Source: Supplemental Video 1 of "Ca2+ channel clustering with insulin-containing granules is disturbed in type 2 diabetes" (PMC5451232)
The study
The authors use high-resolution live-cell imaging of human β cells and the rat-derived insulin-secreting line INS1 to examine how voltage-gated L-type calcium channels and insulin granules are arranged at the plasma membrane, and how this relates to exocytosis.

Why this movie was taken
It belongs to the single-molecule part of the work. It most likely shows part of one live INS1 cell, filmed by TIRF microscopy, which lights only a thin layer at the plasma membrane next to the coverslip. Green should be EGFP-CaV1.2, the tagged pore-forming subunit of the L-type channel, expressed at low level so that single molecules can be seen; red should be the granule marker NPY-mCherry. No stimulus is mentioned for this experiment. Single panel, 150 frames, no printed clock, labels or scale bar. Methods give 50 ms exposures at 25°C for single-molecule imaging, but the related figure legend says 50 Hz, so the frame interval is uncertain; the pixel scale of this file is not stated.

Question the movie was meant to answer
How do individual CaV1.2 channel molecules behave over time in the plasma membrane, and how do their positions relate to those of the granules?

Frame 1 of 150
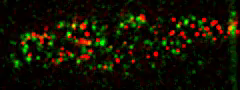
The insulin-secreting INS1 cell keeps part of its granule store at the plasma membrane, and L-type channels there turn electrical activity into secretion. In β cells, glucose metabolism closes KATP channels, the membrane depolarises, CaV1.2 opens, and calcium entering through its pore triggers SNARE-driven fusion. Because calcium falls steeply within tens to hundreds of nanometres of an open pore, a granule's chance of release depends on how close a channel sits and how long it stays. The experiment probes this by following sparsely expressed EGFP-CaV1.2 beside granules marked by NPY-mCherry.

No stimulus is mentioned, so the cell is presumably at rest, with granules held near the membrane awaiting calcium. Its elongated footprint carries many discrete NPY-mCherry granules, some crowded together, and CaV1.2 spots of uneven brightness. Faint spots are probably one or a few channels; the brightest, in the close-up, lies right beside a granule and may hold several. A few channel spots overlap granules, more sit next to them, and others stand alone, so not every channel is paired with a granule. Overlap at diffraction-limited resolution does not prove molecular contact, and one frame cannot separate tethered channels from those drifting past.

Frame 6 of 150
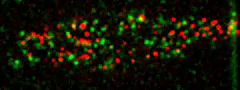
CaV1.2 already shows two kinds of behaviour in the resting membrane, seen against granules that serve only as a fixed map. The NPY-mCherry pattern repeats from frame to frame down to its faint background speckle, so it is a reference image and cannot report docking, granule movement or fusion.

In the close-up, the bright channel spot beside a granule persists, dimming and recovering without leaving. That suggests confinement of one or several channels, probably by scaffold or SNARE interactions (CaV1.2 forms co-clusters with syntaxin 1A in other work [PMC5595989]), though cortical actin could also simply limit their movement. Elsewhere, fainter channels change place or vanish between frames: one appears near a lower granule, then is lost from it within a frame or two. Lateral diffusion would do this, but EGFP blinking, noise and crowding could mimic it, so I cannot join such spots into a single track. Proximity to a granule may therefore be brief for some channels and lasting for others.

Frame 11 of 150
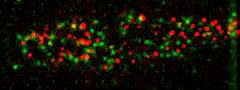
CaV1.2 is rearranging around a marked granule position, and the channel group there changes shape without leaving. In the close-up, its compact signal brightens and broadens against that granule, then by the last two frames stretches along the granule's lower edge, with a separate patch above. Several channels probably share this site and move within a small region around the granule, as loose tethering would allow; a new channel drifting in or EGFP blinking could look similar. This shape change argues against a single immobile molecule here.

Other channels hold position better. One spot between granules appears early and stays almost put for about five frames, so confinement does not require overlap with a labelled granule. A small granule nearby keeps channel signal on top of it throughout, though the intensity fluctuates. Because the granule map is fixed, it cannot tell whether any of this channel movement accompanies granule docking or release.

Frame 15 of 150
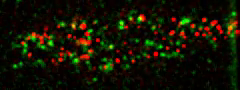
CaV1.2 is thinning out beside one granule while staying at another, so nearness to a granule alone does not guarantee a steady channel load. In the close-up, a band of channel signal runs along the lower edge of an isolated central granule. It fades within a frame, resolves into two spots, then loses the left one and leaves a dim remnant on the right. Lateral diffusion of several channels would explain the dispersal, though blinking or bleaching of EGFP could also remove signal, and the remnant shows that the site is not empty.

By contrast, the small, dim granule to its lower right keeps channel signal on it in every frame, ending brighter. That persistence favours tethering or local trapping, while the brightening could mean another channel arriving or just fluctuation. Nearer the top left, a channel spot between two granules persists with only small shifts, ending against the lower granule. The granule positions come from one fixed image, so only the channel side of this arrangement can be followed.

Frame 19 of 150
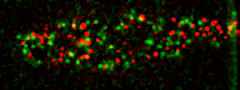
CaV1.2 keeps being redistributed at short range around the marked granules, and some sites retain channels while others lose them. Beside the isolated central granule, the channel remnant brightens over two frames, then dims slightly, but stays at the granule's lower right, so the loss there was only partial. The small, dim granule nearby still carries channel signal in every frame, strengthening the case for trapping there.

Around a small granule at the cell's lower edge, the channel signal shifts from one side to above it, then spreads to both sides. This suggests several channels moving within a shared zone rather than one fixed complex. By contrast, a bright two-lobed group beside an upper granule breaks into weaker, separate spots, probably by diffusion, although EGFP blinking or bleaching could contribute. In hippocampal neurons CaV1.2 likewise exchanges between stable clusters and a diffusing population [PMC5777246].

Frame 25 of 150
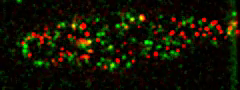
CaV1.2 is now seen moving from the edge of a granule group onto it and staying there, the reverse of the dispersal described earlier. In the close-up, a compact channel spot sits on the upper edge of the crowded granules for about three frames. It then shifts by about a spot's radius onto their right-hand end, where it brightens and remains through the last frames. A channel, or small group, probably diffused locally and was caught there by granule-associated proteins, although so short a shift could also be one EGFP spot fading as a neighbour appeared.

The isolated granule nearby keeps a channel spot at its lower right, while the others above it regroup into a pair without covering it, so its channels look loosely corralled. The small, dim granule beyond still holds channel signal, dimming and then partly recovering, which fits blinking or channel exchange at a lasting site.

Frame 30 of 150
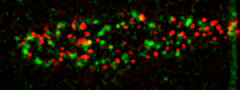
CaV1.2 now gathers at a granule that lacked it, while a bright channel cluster persists away from any labelled granule. In the close-up, the upper-middle NPY-mCherry granule has no clear channel signal at first; signal then appears on its left edge and stays for the last three frames. Local diffusion followed by capture would explain this, though EGFP recovering from a dark state could too. A smaller granule nearby is overlapped more strongly from frame 27 to 29, before the signal shifts to its upper left edge.

To the left, the two-lobed channel cluster stays within its small area for all six frames, its lobes changing shape. Several channels are probably held there by scaffold or cortical actin, so clustering does not require a visible granule, although an unlabelled or deeper one could be missed. At the upper right, another group contracts from a band into a compact patch, then elongates again, suggesting movement within a shared zone.

The crowded granules still carry channel signal at their right-hand end despite brief dimming, supporting retention there.

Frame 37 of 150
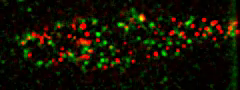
CaV1.2 is leaving sites that looked like lasting traps, so retention at a granule or cluster is finite. In the close-up, the channel signal at the right-hand end of the crowded granules spreads along their lower edge for two frames, then is lost abruptly and does not return. Spreading before loss suggests release and diffusion, though EGFP bleaching could end the signal just as suddenly. The recent capture at the upper-middle granule also looks brief, because that granule now lacks clear channel signal, and the granule-free two-lobed cluster has weakened into faint spots.

Elsewhere, an elongated channel group loses its upper part while the lower part becomes a compact spot just above a small granule and stays there. Another spot persists at that granule's lower right, so channels can be held beside a granule without overlapping it. The small, dim granule still keeps its channel signal, so the length of stay differs between granules.

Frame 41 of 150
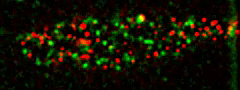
CaV1.2 is leaving one granule in short steps while accumulating at another, so release and retention occur side by side. In the close-up, a channel spot touches the underside of a small upper granule, brightens, then shifts downward over the last three frames until a clear gap separates them. This gradual displacement fits lateral diffusion after a weak hold better than bleaching, which would remove signal in place. The elongated channel group to the left shrinks and ends as a compact spot against the same granule's left side, so one channel may leave as another arrives, though crowding prevents a certain track.

At the large, bright granule nearby, channel signal expands along the lower-left edge and then overlaps more of the granule without leaving. Several channels are probably gathering and moving around its rim. A separate channel spot away from labelled granules stays almost fixed, again showing confinement without one.

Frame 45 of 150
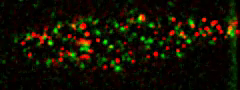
CaV1.2 is dispersing from a cluster without a labelled granule while collecting between two granule groups. In the close-up, the bright multi-spot cluster near the cell's lower edge extends toward neighbouring granules, shrinks, then leaves only faint patches. A new spot finally lies just above a small, dim granule there, perhaps a channel from the cluster, but crowding prevents a sure link. Spreading before loss favours release and diffusion, although EGFP bleaching could contribute. Meanwhile, faint signal between the crowded granules strengthens into a band that persists, probably several channels held in that gap.

A persistent channel spot nearby is briefly bridged by weaker signal to a granule for two frames, then stands alone again, consistent with one channel making a short visit. The small, dim granule keeps its channel signal. The build-up at the large, bright granule proves temporary: overlap peaks, then retreats toward its left edge.

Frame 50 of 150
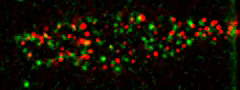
CaV1.2 is being exchanged between neighbouring sites, with channels gathering at some as they thin out at others. In the close-up, the channel band held between the crowded granule groups contracts into a compact patch, narrows, then dims in the last frame without emptying. Release, bleaching or a blink could explain that dimming, so it does not yet show that the store has gone. The right-hand end of the upper group, emptied earlier, again overlaps channel signal, suggesting that channels can reoccupy the same site.

The persistent lone channel spot dims, shifts toward a small granule and stays against its lower right for the last three frames, as local diffusion followed by weak capture would produce. Below, diffuse channel signal sharpens into a bright spot that holds almost still away from any labelled granule. A moving channel may have slowed, since motion blurs a spot, or several may have converged. The small, dim granule keeps its channel signal.

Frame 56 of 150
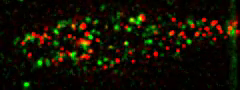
CaV1.2 keeps to the same membrane sites while its numbers there fluctuate, as one spot splits and a thinned store recovers. In the close-up, the bright spot held away from any labelled granule divides within one frame into two neighbouring spots, which remain a pair with fluctuating brightness. This favours the earlier idea that several channels had converged there, loosely confined rather than fixed in one complex, although a newly arriving channel could contribute.

Channel signal in the gap between the crowded granule groups recovers within two frames and ends mostly against the upper group. That site was thinned rather than emptied, and blinking could account for the dip. A small granule to the right, without clear channel signal for most of the interval, gains it in the last two frames. Lateral capture is likely, but no approach is seen, so EGFP recovering from a dark state remains possible. Meanwhile the small, dim granule loses some of its channel signal, perhaps through channel departure, blinking or bleaching.

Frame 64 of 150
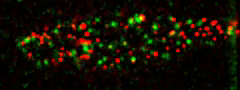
CaV1.2 channels are making visits of very different lengths, with brief contacts at some granules beside lasting occupancy at others. In the close-up, the large upper granule keeps channel signal on its left edge throughout; the adjoining lobe dims and then brightens strongly, suggesting several channels sharing that rim. A small granule to its left has channel signal that moves beneath it, overlaps it for about two frames, then is gone, as expected of weak capture and release. Diffuse signal to the right sharpens into a compact spot that largely stays put, probably as a moving channel slows.

Two small granules lower down each lose their channel signal for a frame and regain it in place. EGFP blinking explains this more simply than departure and return, so the sudden gain at the lowest granule, seen only in the final frame, may not be an arrival. A fixed spot outside the cell also fades within a few frames, showing that signal loss need not mean channel movement.

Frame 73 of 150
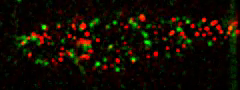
CaV1.2 is leaving the large upper granule, so the channel build-up described there last time was temporary. In the close-up, the bright adjoining lobe and the overlap on the granule weaken together from frame 65. The lobe rallies briefly, then is lost in one step at frame 69, and the overlap falls to a low level about two frames later, leaving mainly NPY-mCherry signal. Channels remain around the smaller granule just to its left. Several channels unbinding and diffusing away would produce this staggered loss, although EGFP bleaching could do the same.

Occupancy elsewhere differs from granule to granule. A small granule lower down keeps a compact, motionless channel spot against its upper edge throughout, dimming only at the end, as lasting tethering would allow. At a central small granule, channel signal shifts from overlapping it to just beneath, fades, briefly returns there and is lost again, suggesting repeated short visits or blinking. To the right, a channel spot without a labelled granule stays nearly fixed, again indicating confinement by something else.

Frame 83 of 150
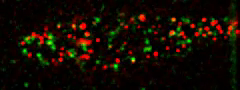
CaV1.2 is building up along one flank of a crowded granule group, after only a brief stay beside a small granule just above. In the close-up, the bright channel spot beside that small granule dims sharply at frame 76 and is gone from its place by the next frame. Weaker signal next appears between this granule and the group, so a channel may have diffused across, but bleaching plus an independent arrival is equally possible. Along the group's right side, another small granule holds channel signal through the interval; from frame 81 that signal brightens and lengthens into a chain. Several channels are probably collecting beside those already retained there, held by granule-associated proteins or cortical actin.

Below, a channel group without a labelled granule changes from two parts to an elongated band but stays in its area, again suggesting loose corralling. A spot beside a lone granule at the left dims once and returns, as blinking would allow. Local channel supply thus changes within a few frames even at an occupied granule.

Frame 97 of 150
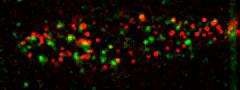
CaV1.2 is staying at some granules, vanishing from another and moving up to a further one. In the close-up, a bright channel spot sits motionless on the upper edge of a small granule, dims at frame 91 and is absent by frame 92, without returning. With no gradual dimming or drift first, single-step EGFP bleaching explains this well, though rapid escape is possible; so motionless a spot could even be a molecule stuck to the glass. To its left, channel signal instead hugs a small lower granule, brightens, then shifts upward and finally overlaps the larger granule beside it, as channels diffusing between neighbouring sites would.

Another small granule keeps channel signal throughout, favouring tethering. So does the small granule on the crowded group's flank, although the chain beside it soon shortens: the extra channels disperse or bleach while others stay. The granule-free cluster loses most of its lower part while the upper opens into a ring, then two compact spots, suggesting several channels moving within a corral.

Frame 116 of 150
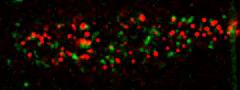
CaV1.2 is shifting between fixed membrane sites and collecting around a granule that lacked it. In the close-up, two channel spots without labelled granules stay put on either side of a small granule at the right. Around frame 100, signal stretches from the brighter, right-hand spot toward that granule's upper edge. A bright spot lies there from about frame 101 to 106 as the right-hand site dims, then fades unevenly and is gone by frame 115, with the right-hand site bright again. Several channels probably share that site and one moved out briefly, since bleaching alone would not displace signal.

To the left, the granule-free channel pair keeps regrouping within its area, while a small granule above it gains channel signal by frame 107 and keeps it, as local diffusion and capture would allow. The uppermost small granule loses most of its overlap at frame 107 and regains it, by blinking or re-entry. The granule to its lower right loses its adjacent channel for good.

Across the cell, fewer bright channel spots remain, so cumulative EGFP bleaching probably contributes to the losses. The small, dim granule keeps its channel signal, which slides toward its lower right over the last frames.

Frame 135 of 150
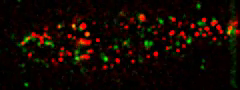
CaV1.2 is leaving the small, dim granule that had held it almost without a break since the start. Its channel signal has slipped to the granule's lower right, drops sharply at frame 118 and fades out over the next few frames without returning. Displacement before loss favours release over bleaching, and the channel spot soon visible farther to the right may be the same channel, although the link is not certain.

In the close-up, the granule-free cluster turns from an oblique band into a horizontal one by frame 122, separates into two spots by frame 129 and draws together again. It stays bright without leaving its area, so several mobile channels are probably corralled, perhaps by cortical actin or a scaffold. Below and to the right, diffuse channel signal fades as signal appears at a small granule by frame 121 and remains, weaker, at the end. Local diffusion and capture fit, though the source is uncertain. The uppermost small granule loses its channel signal, regains it strongly by frame 125, then carries it on its left flank, suggesting loose binding.

The recent gain at the granule above the cluster proved temporary, its overlap fading at frame 117. Above the crowded granules, another granule abruptly gains signal at frame 133 and keeps it.

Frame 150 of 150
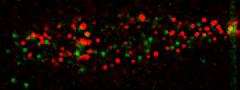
CaV1.2 ends the recording as it began, moving, regrouping and making contacts of unequal length at the marked granules. In the close-up, overlap at the large upper granule strengthens by frame 137, retreats to its left edge by frame 140 and then nearly disappears, suggesting weak capture and release or EGFP bleaching. The central small granule gains bright channel signal directly beneath it at frame 147 and loses most of it by the end, another short visit or blink. The granule above the crowded group, newly occupied at frame 133, keeps its channel signal until about frame 147 and then weakens, a stay of roughly 15 frames.

The bright granule-free cluster compacts, tilts into an oblique band and finally separates into two weaker spots in nearly the same place. That rearrangement fits several mobile channels in a loose corral, while the dimming probably includes bleaching. To its right, two channel spots without labelled granules remain at sites they have held since the first frame. At the left, the channel band along the crowded granules breaks up after frame 137.

Most channel contacts with granules are thus transient, and the longest-lived confinement is not at a granule. Tethering remains an inference.

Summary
In an INS1 cell, L-type channels admit calcium that triggers granule fusion, so a granule's readiness depends partly on nearby CaV1.2. Here channels rearranged quickly around marked granules. The movie lasts about 7.5 s at 50 ms per frame, or 3 s at 50 Hz; times below assume 50 ms.

By about 1.2 s (frame 24), one channel spot had shifted onto a granule group; by 1.7 s (frame 33) it was gone. Channels gathered between granule groups (2.3 s, frame 45), thinned briefly (2.5 s, frame 50) and recovered. One small, dim granule held channel signal almost without a break for 117 frames (5.9 s), until the signal slipped off its edge and was lost. Two channel spots without a labelled granule kept their places for the whole movie, and a granule-free cluster kept regrouping within its area. Detected spots fell from about 65 to 37 per frame, probably largely through EGFP bleaching.

The NPY-mCherry pattern is one fixed image: even its faint background speckle repeats from frame 1 to 150, and it does not fade. The movie therefore says nothing about granule movement, docking time or fusion.

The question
Partly answered. CaV1.2 spots probably mix lateral diffusion with temporary confinement, and are found on granules, beside them and away from them. Displacement in frames 37–41, 100–106 and 112–118 supports movement; regrouping in frames 117–135 supports confinement of several channels. CaV1.2 in hippocampal neurons similarly exchanges between stable clusters and a diffusing population [PMC5777246].

Granules do not hold channels permanently, and confinement does not require a labelled granule. Averaged over the movie, channel signal at granule positions is about 1.3 times that at shifted positions, but without the four most occupied granules the excess is no longer distinguishable from chance, and the right-hand part of the cell shows none. So a few granules, rather than granules in general, carry the association. The granule positions may date from another moment, a small misalignment between the two images would blur 'on' versus 'beside', and crowding and blinking prevent secure tracks.

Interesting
First, the most persistent channel spots include two with no labelled granule, present from frame 1 to 150 apart from brief blinks, and a neighbouring cluster whose spots regroup in one small region. An actin corral or scaffold could confine them. I am sure of the persistence, unsure of the cause; an unlabelled granule or, for the fixed spots, attachment to the glass are alternatives. Actin disruption with single-molecule tracking, plus a second granule marker, would test this.

Second, the small, dim granule's long stay ends with displacement: the spot moves to the granule's lower right over about six frames before it is lost (frames 112–118). That favours release of a tethered channel over bleaching. I am fairly sure of the shift, less sure that it was one channel. Tracking many such endings, with a slower-bleaching label, would separate release from bleaching.

Third, granules differ greatly in channel contact: a small granule on the flank of the left-hand group carries signal in about nine-tenths of frames, an isolated bright granule in the right half in about 1%. This could reflect differences in release readiness. I am sure of the difference, but sparse labelling misses channels. Depolarising the cell and comparing fusion with prior channel occupancy would test it.

